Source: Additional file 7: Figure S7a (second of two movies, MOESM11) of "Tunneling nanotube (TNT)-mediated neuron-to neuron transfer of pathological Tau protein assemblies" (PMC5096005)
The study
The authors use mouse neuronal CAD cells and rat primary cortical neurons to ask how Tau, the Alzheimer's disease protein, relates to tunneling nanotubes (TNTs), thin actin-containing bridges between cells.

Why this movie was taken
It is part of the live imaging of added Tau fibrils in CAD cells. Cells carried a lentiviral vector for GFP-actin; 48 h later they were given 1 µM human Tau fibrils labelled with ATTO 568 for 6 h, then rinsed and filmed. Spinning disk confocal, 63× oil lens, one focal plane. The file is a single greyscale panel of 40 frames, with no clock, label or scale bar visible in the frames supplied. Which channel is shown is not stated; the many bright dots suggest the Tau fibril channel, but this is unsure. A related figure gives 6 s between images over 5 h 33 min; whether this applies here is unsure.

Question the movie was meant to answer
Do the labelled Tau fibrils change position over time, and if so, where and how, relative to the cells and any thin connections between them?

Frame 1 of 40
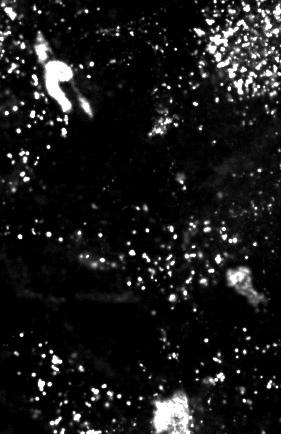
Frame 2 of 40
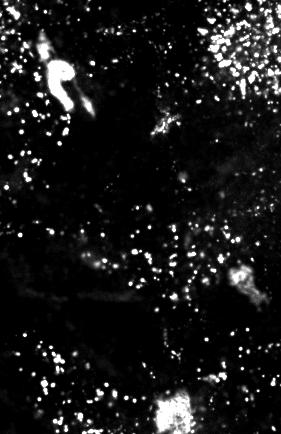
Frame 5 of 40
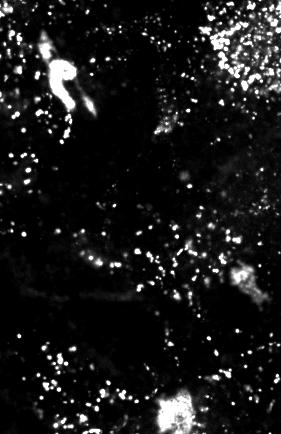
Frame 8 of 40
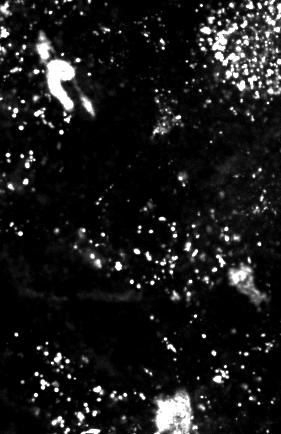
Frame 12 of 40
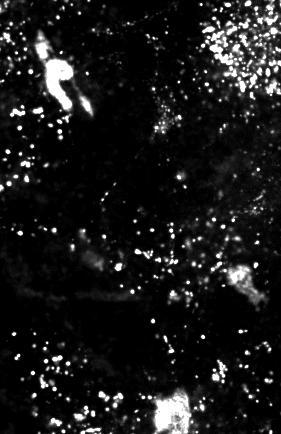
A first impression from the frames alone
Tau cargo moves one way on the bridge while traffic in the neck of the same field goes both ways. Frames: successive beads on the bridge pause and run on separate schedules, but their net motion is always toward the loaded cell. Over the same frames, vesicles in the broad neck reverse repeatedly. Known: parallel actin filaments or uniformly oriented microtubules allow one motor type to give one direction. Inference: the bridge may be a uniformly polarised track, set perhaps by which cell built it. It is a single bridge with few beads.

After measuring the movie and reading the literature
Tau beads cross a cell bridge one way
On the one bridge filmed, all five Tau beads followed by hand ended nearer the same cell, each at its own pace; the paper already shows this one-way trip, and the contrast with two-way traffic in a nearby broad neck is visible but too thinly sampled to be firm.

First, what goes against the finding. It rests on one bridge and five beads. When tracks are built without hand seeding, only seven bridge tracklets move clearly: six forward and one back, the latter 10 px off the path (39). The contrast with the neck, 6/1 against 6/10, is not significant (p = 0.07; 0.08 and 0.46 at stricter thresholds) (39). A faint spot near the upper end may drift backwards (21, 38), and one bead on a neighbouring strand does reverse (21). No test of the proposed cause is possible: no polarity, motor or microtubule is imaged, and the builder of the bridge is unknown.

What is seen is still clear in kind. After removing jitter (4), the bridge kymograph shows rising tracks and no long falling one (8, 17). Five of five hand-followed beads end nearer the upper, loaded cell (21). They do not move as one. One bead waits for five frames while another advances, then catches up. A second merges with a slower bead and reappears 37 px further on, and the brightness before, during and after supports that reading (29). This rules out the bridge sliding as a whole as the only cause. With the scale taken from the paper's kymograph, the fastest step is about 1.1 um/s, against usual steps of about 2-5 um/min, which overlap actin retrograde flow (30). The bridge also loses actin signal as filming goes on (20).

I read this as active transport mixed with flow-like movement. Whether a uniformly polar track sets the direction cannot be told: a supply of beads at one end, watched for under four minutes, would look the same. The neck is broad cytoplasm and not a matched control.

The paper already holds the core. It says Tau goes from donor to recipient (5), circles a bead crossing this bridge in Fig. 6a (15), and plots this bridge in Fig. S7c (7, 23). Figs 5, 7, S4 and S5 add fixed-cell location, speeds and bridge formation, not direction or polarity (6, 41, 42, 43). The nearest other paper, on the same CAD cells, proposes one-way transport per tube on a parallel actin bundle, with direction depending on the cell of origin (34). Other cell types show two-way traffic (35, 36).

No second CAD bridge was available: the other CAD Tau movies are this bridge, and the single neuron field has one clear bead (16, 22). What is left is small: two of five beads with rare fast bursts, worth faster imaging with a microtubule marker.

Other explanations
1. Supply from one end plus short sampling. For: five beads, under 4 min, one bridge. Against: nothing measured. Not excluded; 35%, compatible with active transport.
2. Retrograde actin flow or surfing on the outside. For: usual steps of 1-3 px/frame (about 2-5 um/min) overlap reported flow; the neighbouring strand carries bead R1 smoothly at 0.94 px/frame, about 1.7 um/min (21); HPV particles move at 2.2 um/min, peaks 1.6 and 2.9 (30). Against: there, particles on one protrusion share one speed; flow cannot give the bursts of C and D. About 25% as the whole account; likely for part.
3. Whole bridge sliding. For: actin signal in the lower bridge falls from 161 to 37, and the attachment shifts up to about 10 px (20). Against: uncorrelated steps and overtaking (21, 29). 5% as the whole cause.
4. Drift or wrong linking. Drift excluded by fixed objects (4). Identity through the A and C merger (frames 25-26) is inferred from brightness; hand seeding is a bias. 5% for direction, more for individual bursts.
5. Unmatched control: broad neck cytoplasm is expected to show two-way traffic under any mechanism.

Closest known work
Nearest: PMC6341166 (opened, 34), same CAD cell line: one parallel actin bundle per nanotube, and an explicit proposal that each tube transports one way, with opposite directions for tubes from opposite cells; mitochondria seen moving one way at 0.05 um/s. Same idea as the first reader's; cargo differs, and polarity was not resolved there. Left as new: only the neck contrast (weak) and the two bursting beads.
PMC5096005 (source, opened): same bridge, same direction.
PMC10195781 (opened, 36): nanotubes with one-way and two-way transfer, including alpha-synuclein and mitochondria in opposite ways on the same tube.
PMC13232226 (preprint, opened, 35): microtubules of mixed polarity and two-way lysosome traffic in other cell types.
PMC2518865 (opened, 30): retrograde surfing of virus particles; matches the slow component only.
PMC11011538, PMC8291706, PMC5362504: search results only.

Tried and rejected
Drift: rejected (4). Rigid sliding as sole cause: rejected (21, 29). Direct view of actin flow: failed, bleed-through (17, 18). Unseeded tracklet test of bridge against neck: direction agrees, difference not significant (39). Neuron kymograph: too sparse (22). Fig. S7 page 2: same page returned (40).

